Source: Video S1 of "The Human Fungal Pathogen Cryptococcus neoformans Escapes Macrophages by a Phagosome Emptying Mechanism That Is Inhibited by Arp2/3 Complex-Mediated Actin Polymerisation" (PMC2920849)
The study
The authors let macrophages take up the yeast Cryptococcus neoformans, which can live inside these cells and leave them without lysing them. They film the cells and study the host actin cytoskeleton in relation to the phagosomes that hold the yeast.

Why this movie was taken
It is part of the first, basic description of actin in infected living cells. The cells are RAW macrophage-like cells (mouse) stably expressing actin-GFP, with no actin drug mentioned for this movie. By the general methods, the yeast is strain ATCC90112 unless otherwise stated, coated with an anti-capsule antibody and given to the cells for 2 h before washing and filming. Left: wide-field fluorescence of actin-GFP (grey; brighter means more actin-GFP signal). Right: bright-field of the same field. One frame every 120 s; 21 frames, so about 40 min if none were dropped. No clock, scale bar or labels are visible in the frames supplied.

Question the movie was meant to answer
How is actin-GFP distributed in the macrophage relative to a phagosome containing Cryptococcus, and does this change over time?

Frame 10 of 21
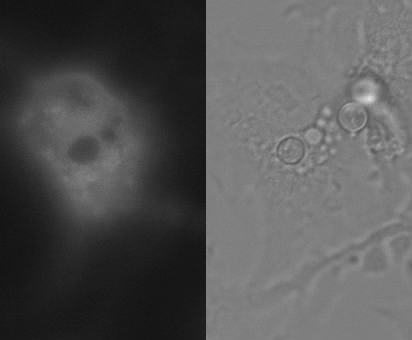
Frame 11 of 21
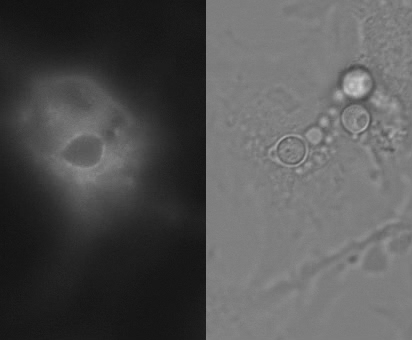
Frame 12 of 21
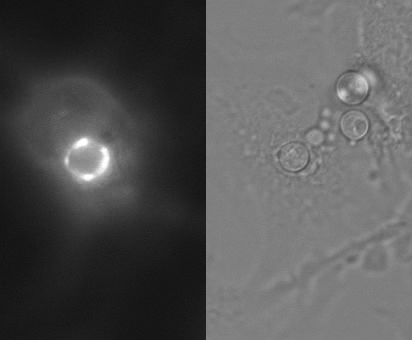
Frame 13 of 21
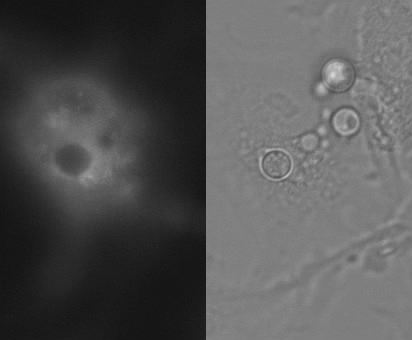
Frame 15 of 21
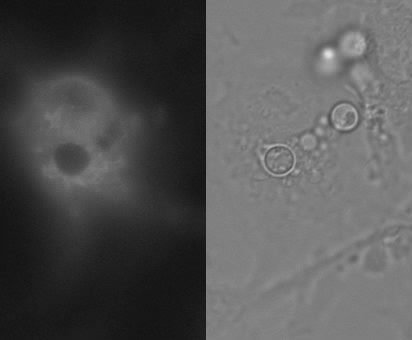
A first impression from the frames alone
A sealed, previously bare phagosome is wrapped by a transient actin shell and stripped again within about 6 min. Seen: no coat through frame 10, a thin rim in frame 11, a dense shell far brighter than the cytoplasm in frame 12, and only a weak patch in frame 13. The yeast stays enclosed. Known: actin normally leaves a phagosome soon after closure, and actin re-assembly on sealed phagosomes has been reported for other particles. Inference: late, local nucleation on a mature phagosome, possibly by Arp2/3, which may contain the yeast, repair the membrane or be unrelated to exit. It is the largest event in the movie and the background does not predict it.

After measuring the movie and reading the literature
Brief actin shell around yeast: already published result
A bright shell of the cell's own actin forms and vanishes within minutes around a yeast already inside the cell; it is real, but it is the paper's own headline 'actin flash', printed from this very movie in Figure 1A.

The event is real, though it is one flash on one phagosome. For ten frames the internal yeast sits in a plain dark hole in the actin-GFP signal, with no rim above the cytosol (ratio 0.88-0.94). In frame 11 a thin rim follows the teardrop outline of the phagosome; in frame 12 a thick patchy ring reaches saturation (ratio at least 1.52); in frame 13 only a lower patch is left, and by frame 14 the ratio is 0.87. Background and bright-field are steady. Signal elsewhere in the cell falls while the total stays the same; this fits actin moving to the phagosome, but a gain change is not excluded.

What this movie cannot test comes first: nucleator, maturity, membrane integrity and cause. There is no 3D stack or outside label for this cell either. Other movies add three cells. S2, with its 3D version S3, shows a clear ring that rises and falls, although its rim is never fully bare. S4 shows patches. S9 shows a weak one-frame rise as dextran leaves, filling the disc and coinciding with a focus-like change. A ruffle over the yeast, or fresh uptake, is unlikely but excluded only by analogy.

The reader's interpretation is partly right. Assembly with Arp2/3 and WASP is supported by antibody and inhibitor data, on a phagosome that can be mature (one illustrated LAMP1 example). Containment is the paper's favoured role: drugs that shorten or reduce flashes raise expulsion, and stabilising actin lowers it, even though phagosomes later expelled spend more time flashing. 'Sealed' is doubtful: the paper finds no flashing phagosome that still holds dextran, and shows one without membrane above it. For this cell leakiness is inferred. Membrane repair is untested.

Nothing here is new. The title and first Results paragraph report the event, Video S1 is the cited example, and Figure 1A prints this cell at frames 10-13. Killed-yeast and bead controls are in Figure 1D, and outside labelling is in Figure S2.

A weak leftover remains. In S2, one cell, the phagosome keeps a radius of 26-28 px while coated and reaches at least 33 px as the coat fades. In S1 the hole is larger at frame 11 but does not grow again later, and S9 does not support it. Drift in z could explain the early growth in S2. I give it 0.08.

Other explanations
1) Ruffle above or below the yeast (about 3%): for, wide field and a real ruffle in frame 3; against, ring matches the outline, and S2, S3, Fig 2A-C and Fig S2 show such rings around internal phagosomes. No 3D stack exists for this cell. 2) Fresh uptake (about 2%): for, actin coats new phagosomes and no outside label was used here; against, the yeast is a dark hole deep in the cell for 10 frames before. 3) Focus, gain or compression artefact (under 1%): for, proportional dimming elsewhere in frame 12; against, steady bright-field and a thin local rim already in frame 11. 4) Within the flash explanation, a flash on an intact phagosome, as the paper relates for latex beads (about 30%): for, no leak marker here; against, the paper found no phagosome with both dextran and a flash.

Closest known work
PMC2920849 (source, opened): identical; same cell and frames; nothing of the reader's finding is left as new. Yam and Theriot (Listeria) and Liebl and Griffiths (latex beads): earlier actin flashes, known to me only through the source paper; not found in my searches and not opened. PMC5900056 (passages opened): cites the source for host actin suppressing vomocytosis; differs in host (Dictyostelium) and shows no flash in the passages read. PMC6021110 (passages opened): phagolysosome leakiness in Cryptococcus-infected macrophages; no actin flash in the passages read. PMC10581180 and PMC6134096 (not opened, abstracts only): Candida hyphae expand or damage phagosomes.

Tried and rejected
Cytosolic depletion as a separate finding: total is conserved, but dimming is proportional across brightness bands, so it cannot be told from gain, and it is expected anyway. Swelling in S9: dextran disc radius 7 to 8-9 px during the leak, actin hole 7 px afterwards; too blurred to use. Two S2 segmentations (threshold in a check, radial) failed by merging with the nucleus or following noise; replaced by circle fits checked by overlay.

